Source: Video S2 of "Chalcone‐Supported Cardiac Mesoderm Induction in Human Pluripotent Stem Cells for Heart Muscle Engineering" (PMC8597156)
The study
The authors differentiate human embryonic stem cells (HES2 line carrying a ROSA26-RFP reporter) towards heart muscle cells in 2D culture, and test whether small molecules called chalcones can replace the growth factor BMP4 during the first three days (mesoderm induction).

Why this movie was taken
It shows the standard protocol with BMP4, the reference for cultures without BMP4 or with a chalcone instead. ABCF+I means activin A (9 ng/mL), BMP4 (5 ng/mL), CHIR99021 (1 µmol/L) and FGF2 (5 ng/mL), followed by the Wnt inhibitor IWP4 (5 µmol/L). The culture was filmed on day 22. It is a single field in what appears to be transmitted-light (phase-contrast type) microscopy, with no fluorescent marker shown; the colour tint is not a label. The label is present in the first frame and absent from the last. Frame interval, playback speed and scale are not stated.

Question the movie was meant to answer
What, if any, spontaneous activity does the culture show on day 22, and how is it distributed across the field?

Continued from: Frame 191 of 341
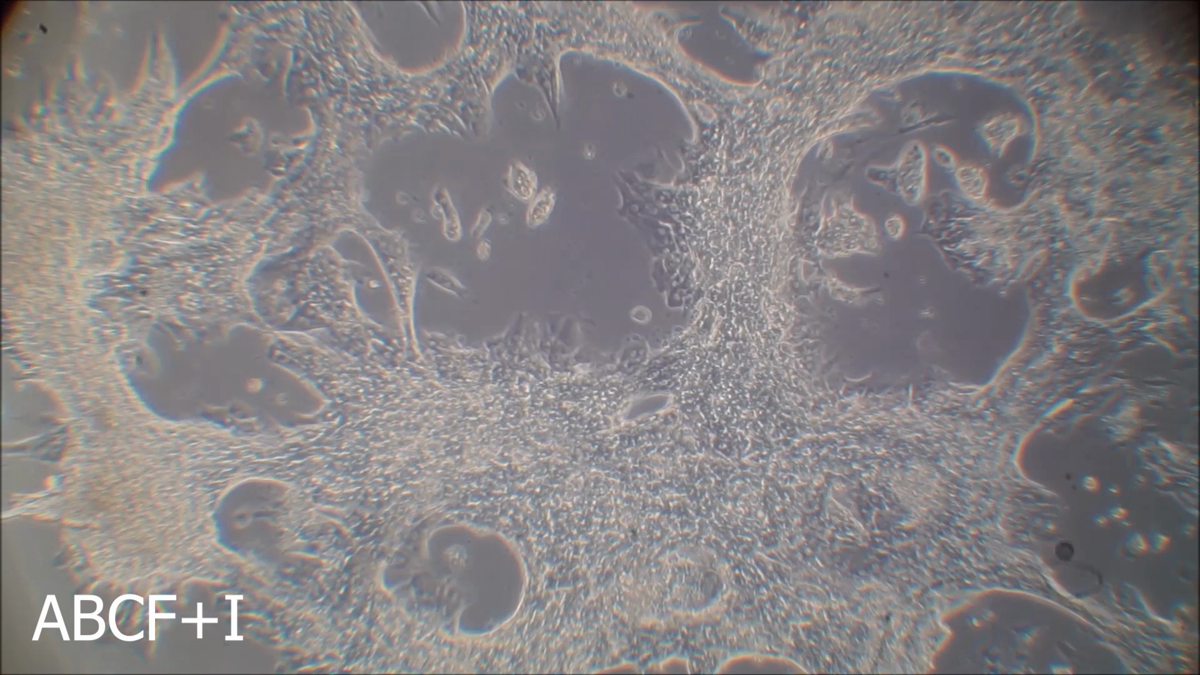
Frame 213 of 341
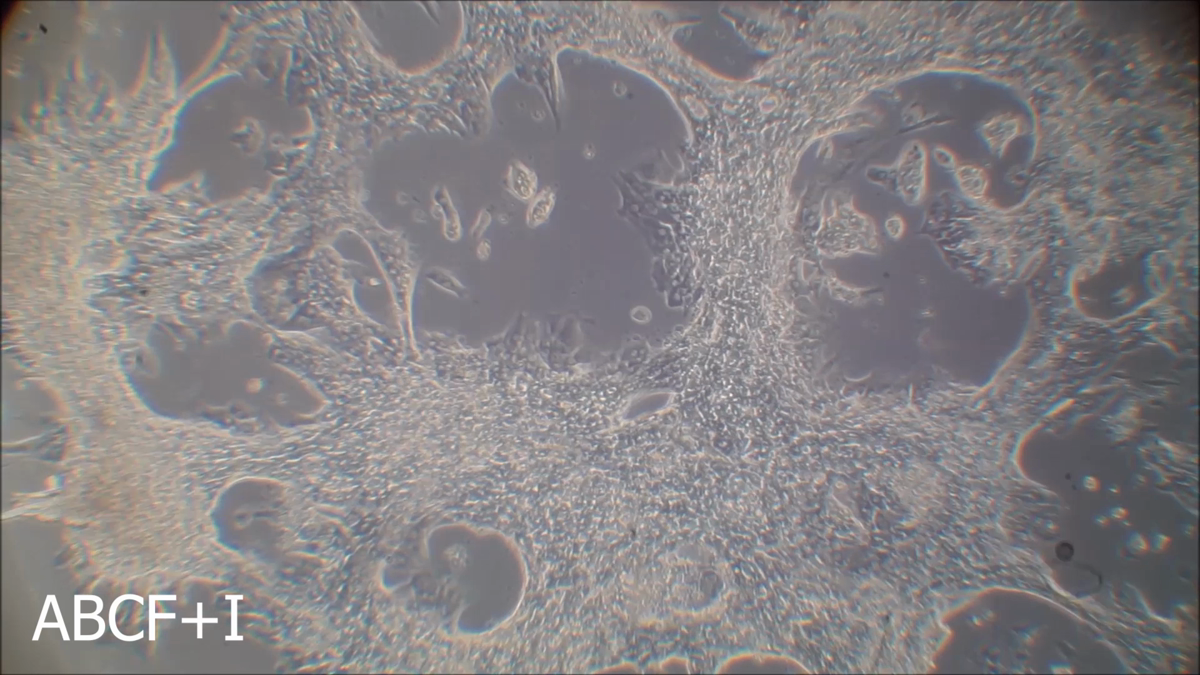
The sheet finishes relaxing, rests, and fires again before the interval ends. The central sheet regains its resting length by about frame 195 and the slit reopens. Little changes until about frame 209, when the far-side tissue shortens by 2 to 3%, the upper band between the two biggest gaps is stretched by about 1%, and the shoulder of the central gap is drawn away from the band. By frame 213 the band has begun to shorten in its turn.

The pause probably reflects slow depolarisation toward threshold, and the abrupt far-side onset the next round of calcium release. It comes 58 to 59 frames after the last onset, so the interval has stayed nearly constant over four onsets.

The elongated far-side cells are hard to follow one by one, but the distance across that tissue shrinks while the central sheet is still relaxed. Active shortening there is therefore more likely than dragging by the centre.

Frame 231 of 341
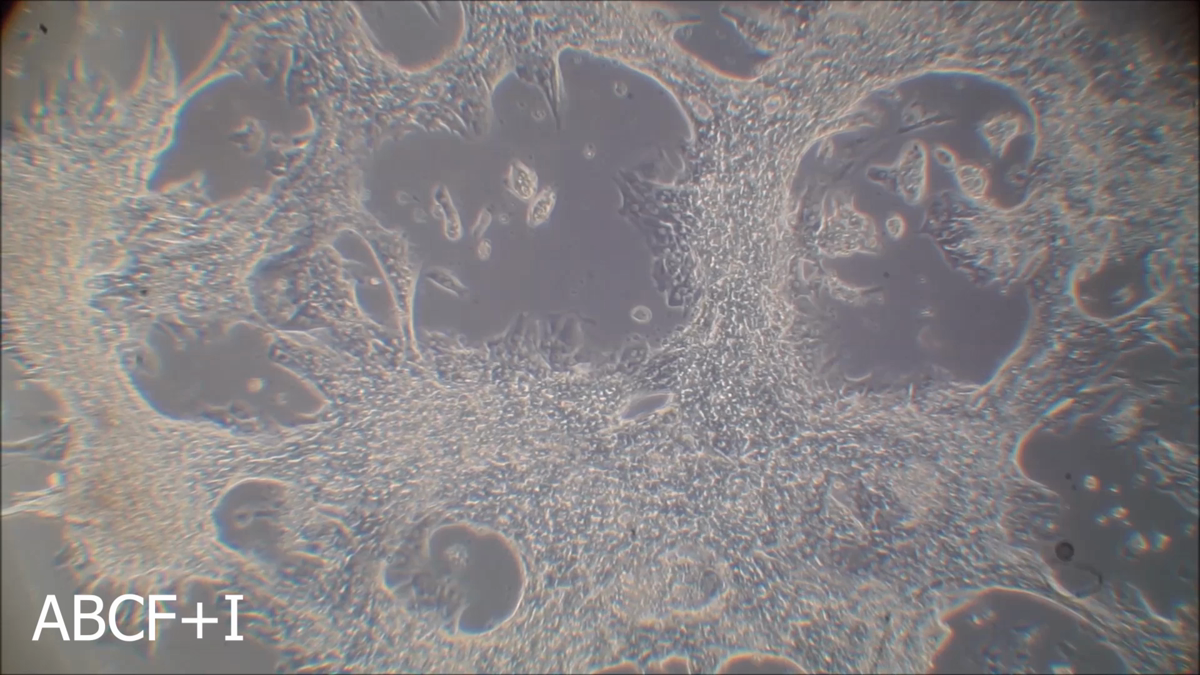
The contraction that began on the far side reaches the central sheet, which then stays contracted. The band between the two biggest gaps shortens by about 1% near frame 215, and the central sheet follows to about 1% by frame 221. Both regions are still short at frame 231, and the slit stays narrow. As the band takes up the load, the shoulder of the central gap returns from its outward position. The clusters inside the gap do not follow these movements.

Once every region is active, the opposing pulls nearly balance, so margins stop moving although the cells are probably still developing force. Lack of motion here means sustained contraction and not rest, which the tissue length shows and the shoulder alone does not.

This is one beat, begun near frame 210, on the same cycle of about 58 frames as the earlier ones.

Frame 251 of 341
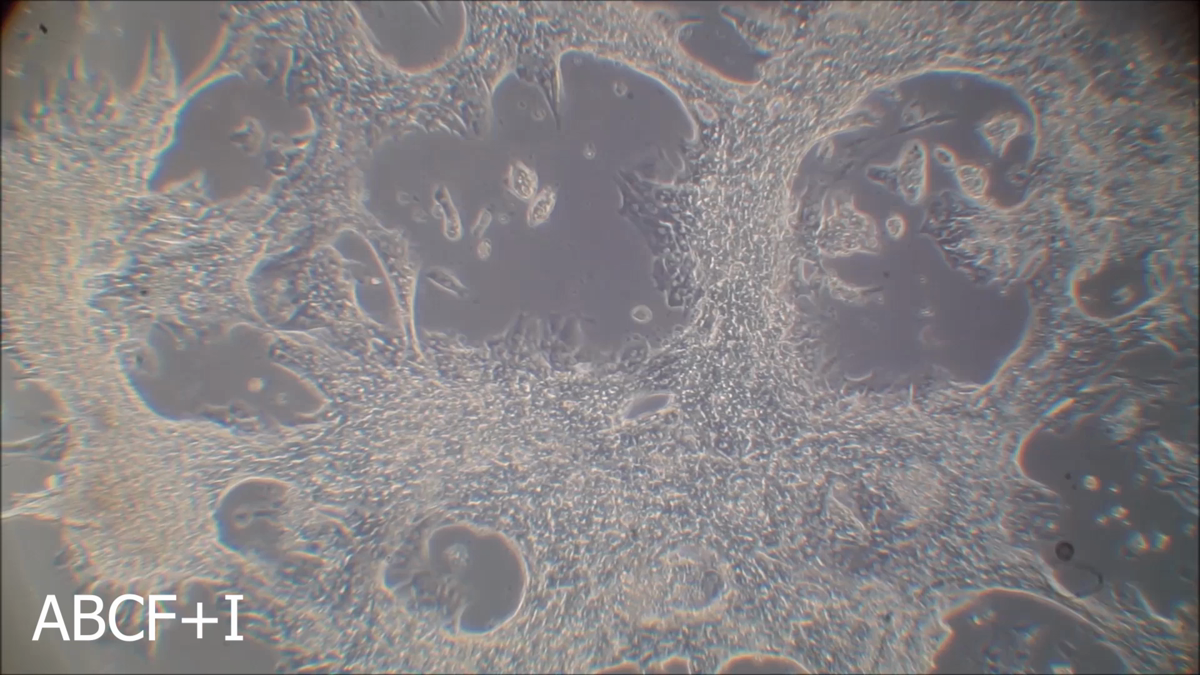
The sheet remains contracted until about frame 243 and then relaxes, far side first. Far-side tissue lengthens from more than 2% short to slightly beyond its resting length by frame 248. The band between the two biggest gaps shortens further at that moment, to nearly 2%, carrying the shoulder of the central gap and the small gap above toward it. By frame 251 the band and central sheet are also letting go. The clusters inside the central gap stay fixed.

The shoulder's inward shift once more marks mechanical imbalance during relaxation: the first cells to contract are the first to release, and those still active pull them out. The same configuration was seen near frames 73, 132 and 189, so the beats are regular and of similar size.

Two movements per cycle, one at onset and one at release, account for the events about half a cycle apart, with no need for weaker intermediate beats.

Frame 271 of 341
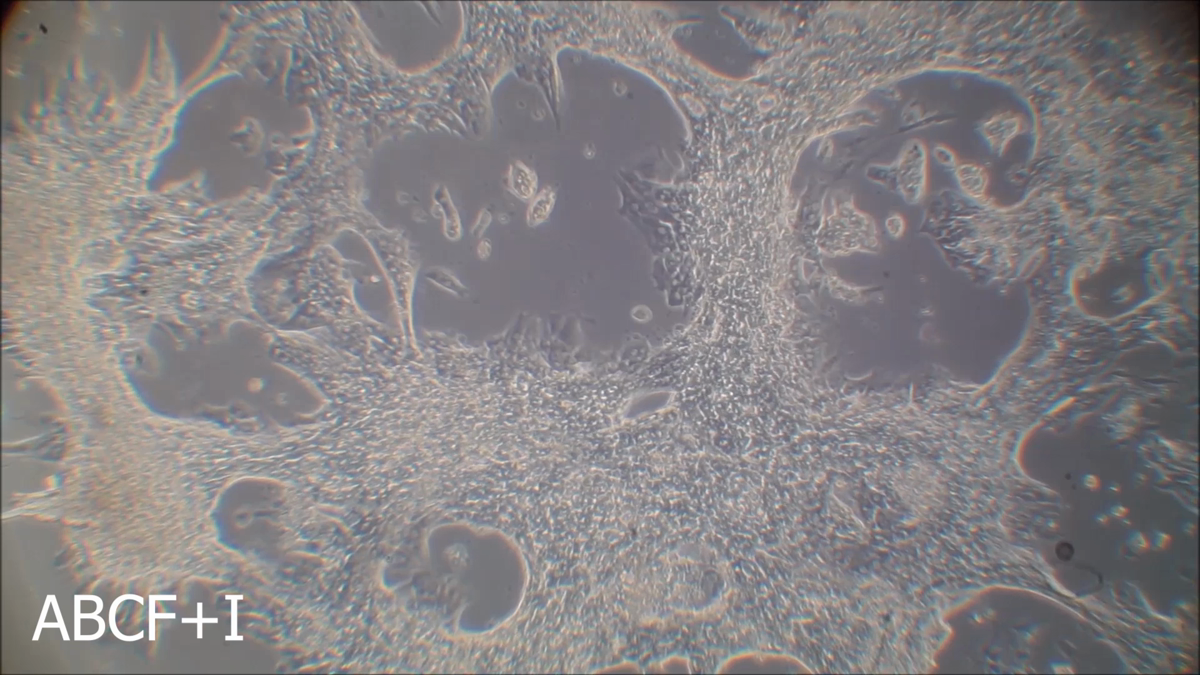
The sheet completes its relaxation, rests for about a dozen frames, and begins to contract again at the end. The central sheet is back to its resting length by about frame 253 and the slit reopens. From frame 268 the far-side tissue shortens by more than 2% in two to three frames, the upper band between the two biggest gaps is stretched by about 1%, and the shoulder of the central gap is drawn away from it.

Probably the far-side cardiomyocytes, or a source just beyond them, have reached threshold again while the central cells are still at rest. The onset follows the previous one by about 58 frames. The largest and fastest shortening is on the far side, not in the band, so contractile force is not confined to the dense central tissue.

Most islands inside the second large gap again keep their shape and place while the adjoining band deforms, and show no visible beat.

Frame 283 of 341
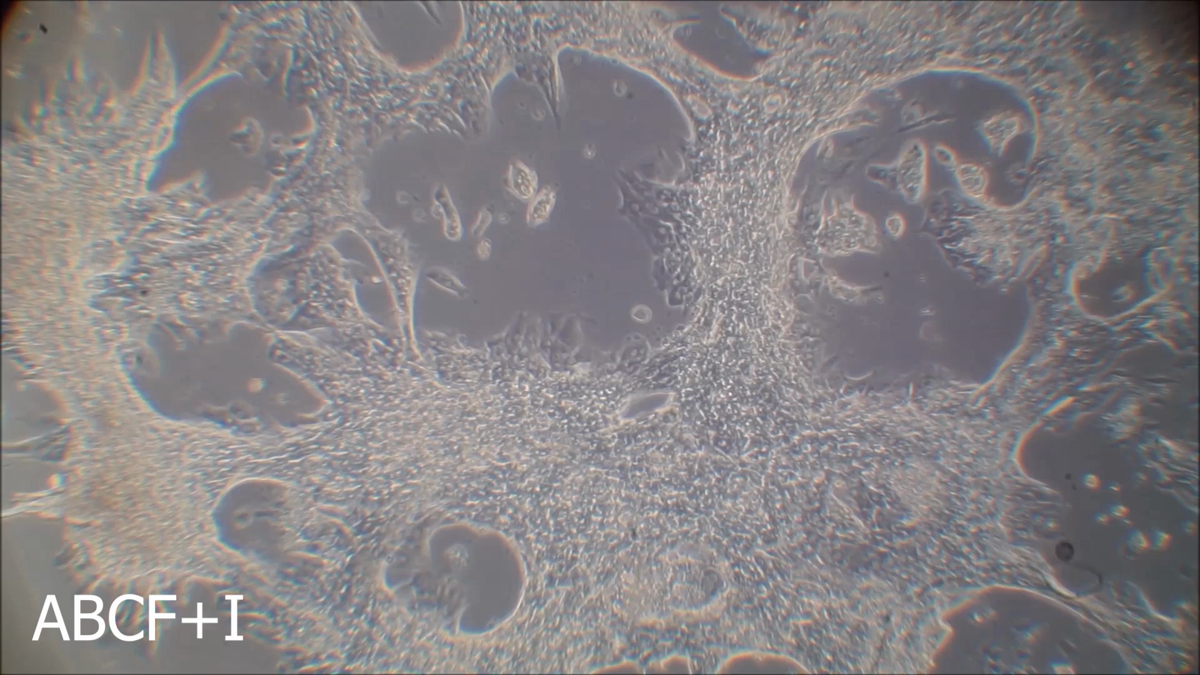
The contraction advances into the central sheet and becomes sheet-wide. The band between the two biggest gaps shortens by about 1% near frame 273, and the central sheet reaches roughly 1.2% by frame 283, while the far-side tissue is held more than 2% short. The slit below the band narrows, and the near wall of the rounded gap shifts toward the far side as that region pulls. The clusters inside the central gap stay put.

Margins converge from different directions because several regions are now shortening at once. The centre gets there about eight to ten frames after the far side, much as in earlier beats, and this repeatable delay supports spread through coupled cardiomyocytes over independent clocks. Part of the delay could be mechanical: the far side's pull may hold the centre stretched until its own force builds. Only voltage or calcium imaging would separate the two.

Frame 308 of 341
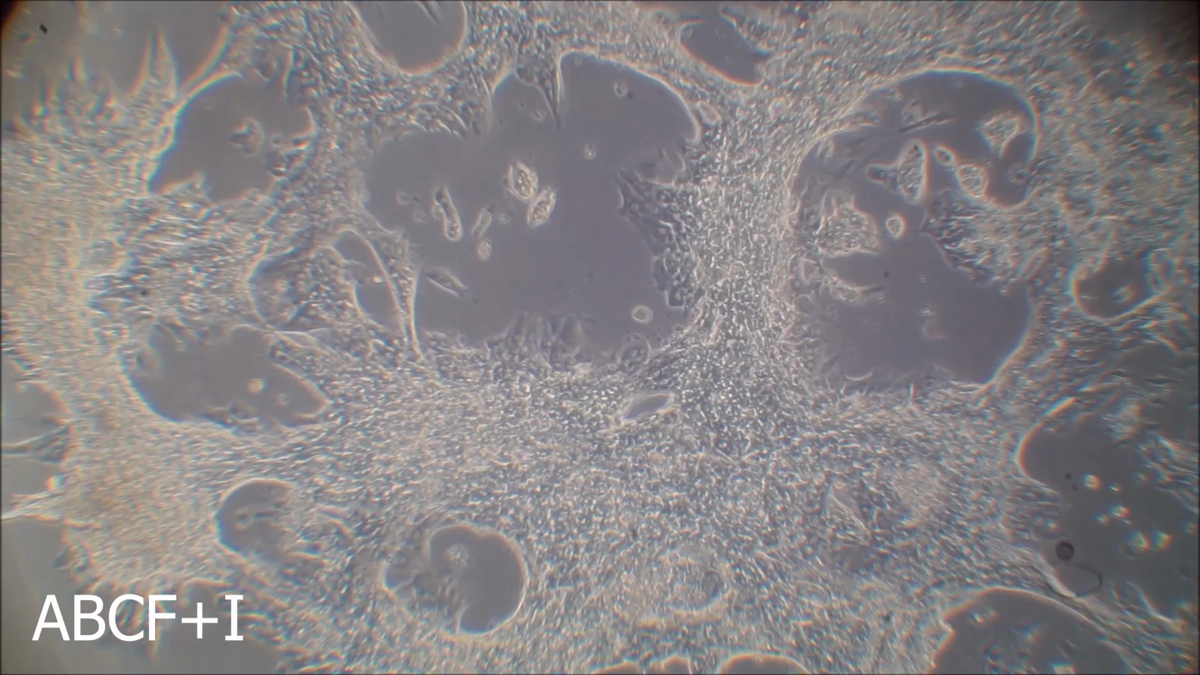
The sheet holds its contraction until about frame 300 and then begins to relax from the far side. Far-side tissue lengthens to just beyond rest by frame 306, and the band between the two biggest gaps, still active, shortens to about 2%, drawing the shoulder of the central gap and the small gap above toward it. At frame 308 the central sheet is still about 1% short. The clusters inside the central gap stay nearly fixed.

This is the same release sequence as near frames 73, 132, 189 and 248, now 57 to 60 frames apart. Such regularity favours a steady spontaneous pacemaker, and the repeated order favours one dominant route of activation through the sheet.

The far side is thus an active partner that contracts early and lets go early. Its brief overstretch just before the centre releases is the one part of its movement that passive pulling explains well.

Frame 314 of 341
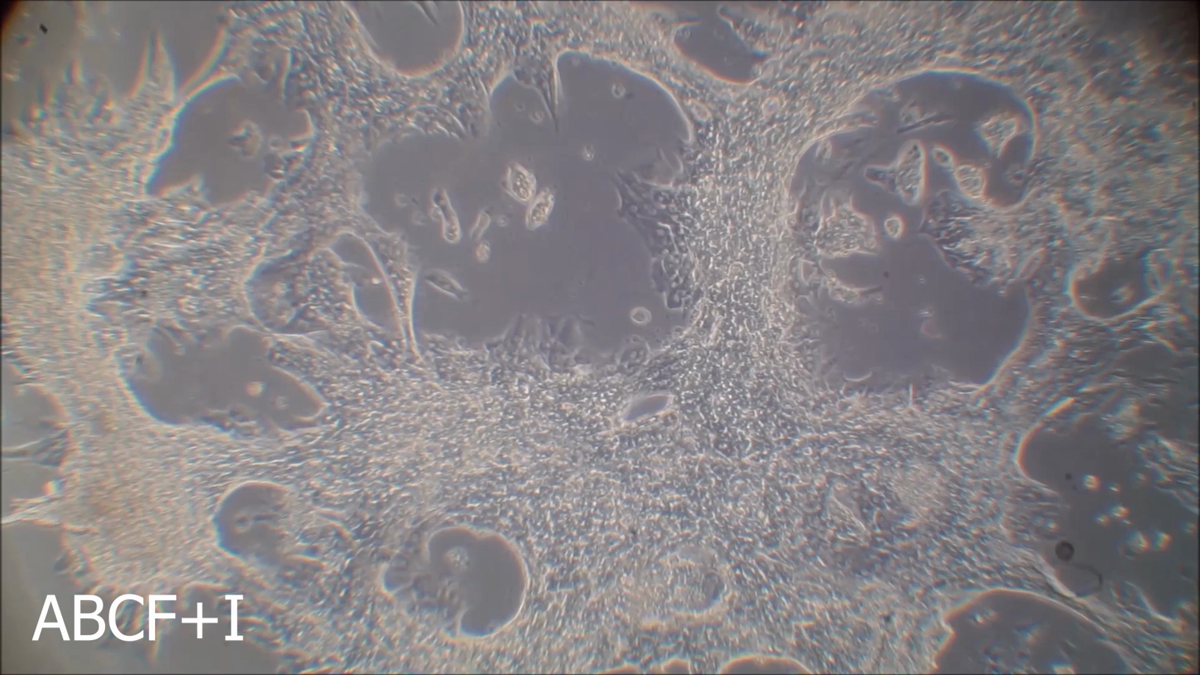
The central sheet relaxes, completing the release that began on the far side. The band between the two biggest gaps and the central sheet lengthen almost to their resting size within about three frames of frame 308, and the shoulder of the central gap withdraws from the band. Probably calcium is being pumped back into stores and cross-bridges are releasing across the centre.

In the last two frames the whole field shifts, isolated clusters included, so that later displacement is not tissue movement. Distances within the tissue do not depend on it, and they show that relaxation was nearly finished before the field moved.

The central release is short compared with the 30 or so frames for which the centre stayed contracted. On the far side the tissue is slightly below its resting length after having been overstretched, as in earlier relaxations.

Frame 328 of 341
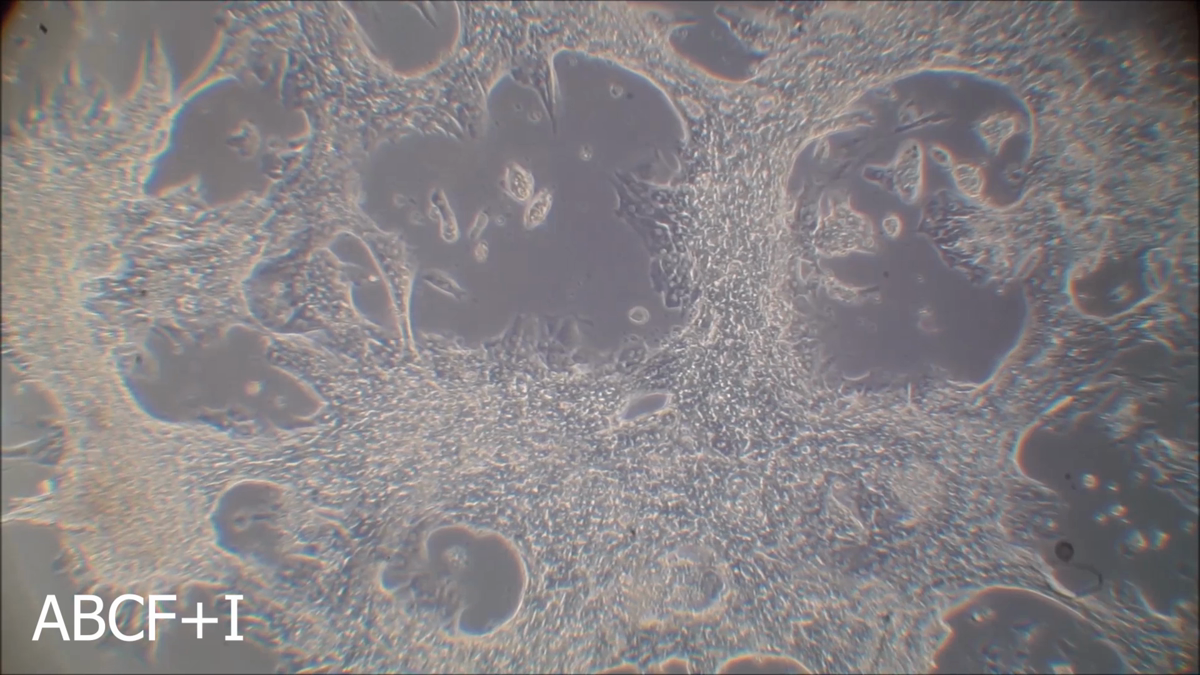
The sheet rests, and the next contraction starts as the interval ends. Lengths across the central sheet, band and far side stay close to their resting values until frame 327, although the whole field, clusters included, keeps shifting. At frame 328 the lower far-side tissue shortens and the upper band between the two biggest gaps lengthens by nearly 1%, the same pairing that opened earlier beats. The shoulder of the central gap moves away from the band by more than the clusters do, so it is being pulled and is not merely drifting with the field.

The cardiomyocytes have probably passed through the electrical pause between beats and the far-side cells have just fired again. This onset is close to 59 frames after the one near frame 268, which fits the established cycle. The shoulder's outward shift is not leftover recoil, since the tissue had already regained its resting length.

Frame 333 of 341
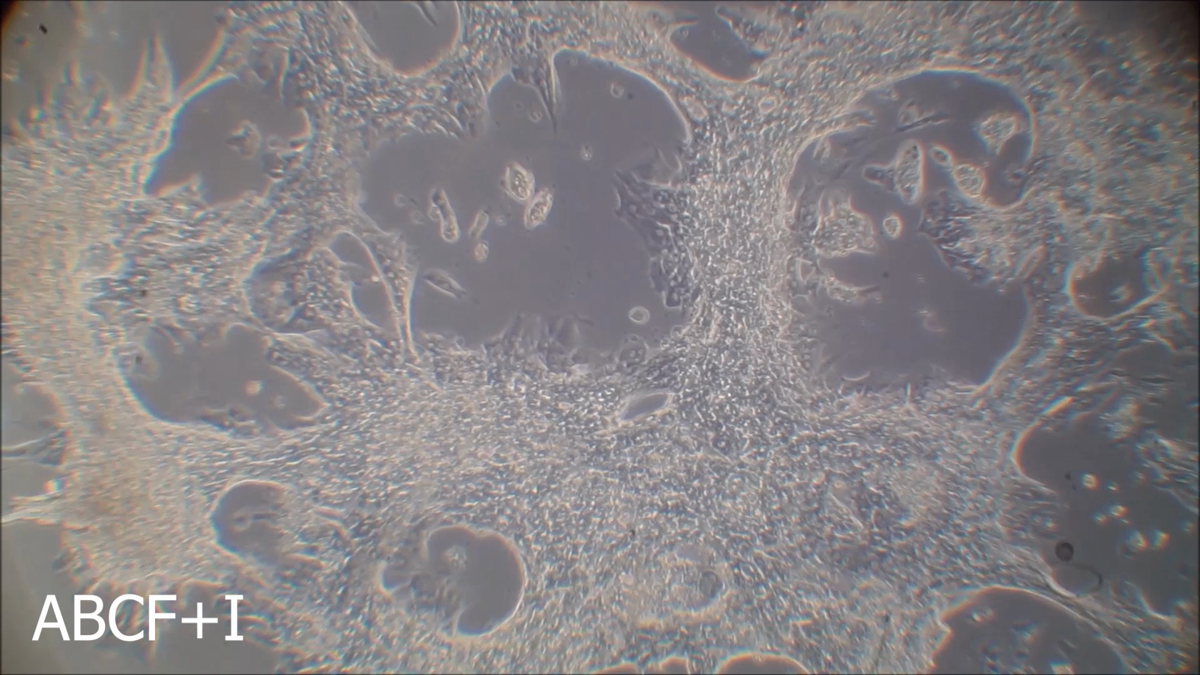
The contraction spreads from the far side into the band. Far-side tissue is more than 2% short throughout most of this interval, and the upper band between the two biggest gaps changes from slightly stretched to about 1% short, while the central sheet is only starting to shorten. The shoulder of the central gap comes back toward the band as the band begins to pull. The clusters inside the gaps shift only slightly, so movement of the field does not explain the change in tissue length.

Cardiomyocytes in the band have probably begun their own calcium-driven shortening a few frames after the far side, with the central cells about to follow. This is a normal beat at its usual time and in its usual order, not a weaker intermediate event: the pull near frame 308 belonged to the release of the previous contraction.

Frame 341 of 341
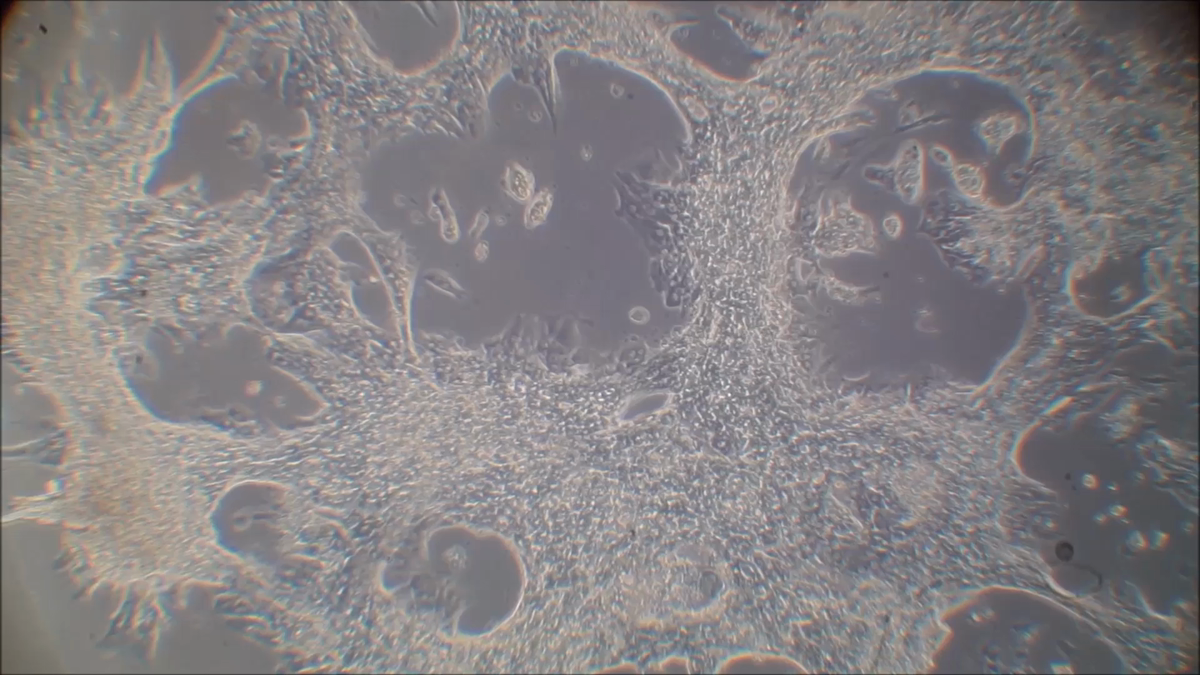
The sheet is still mid-contraction when the recording stops. The far-side tissue is about 2% short, the band between the two biggest gaps about 1% short, and the central sheet has only begun to shorten. The picture is effectively frozen from frame 334, so the lack of movement says nothing about the cells being at rest.

With the label gone, the sheet's corner margin shows finger-like processes extending into a cell-poor area. These were hidden before, not newly grown. Unlike the smooth, curved margins elsewhere, they suggest cells still anchored to the dish, possibly fibroblast-like, though no marker identifies them.

Overall, six contraction onsets, 58 to 59 frames apart, show spontaneous, regular beating that starts on the far side, passes through the band and then the central sheet, and releases on the far side first. That reproducible order supports coupled cardiomyocytes, while most islands in the gaps show no visible beat.

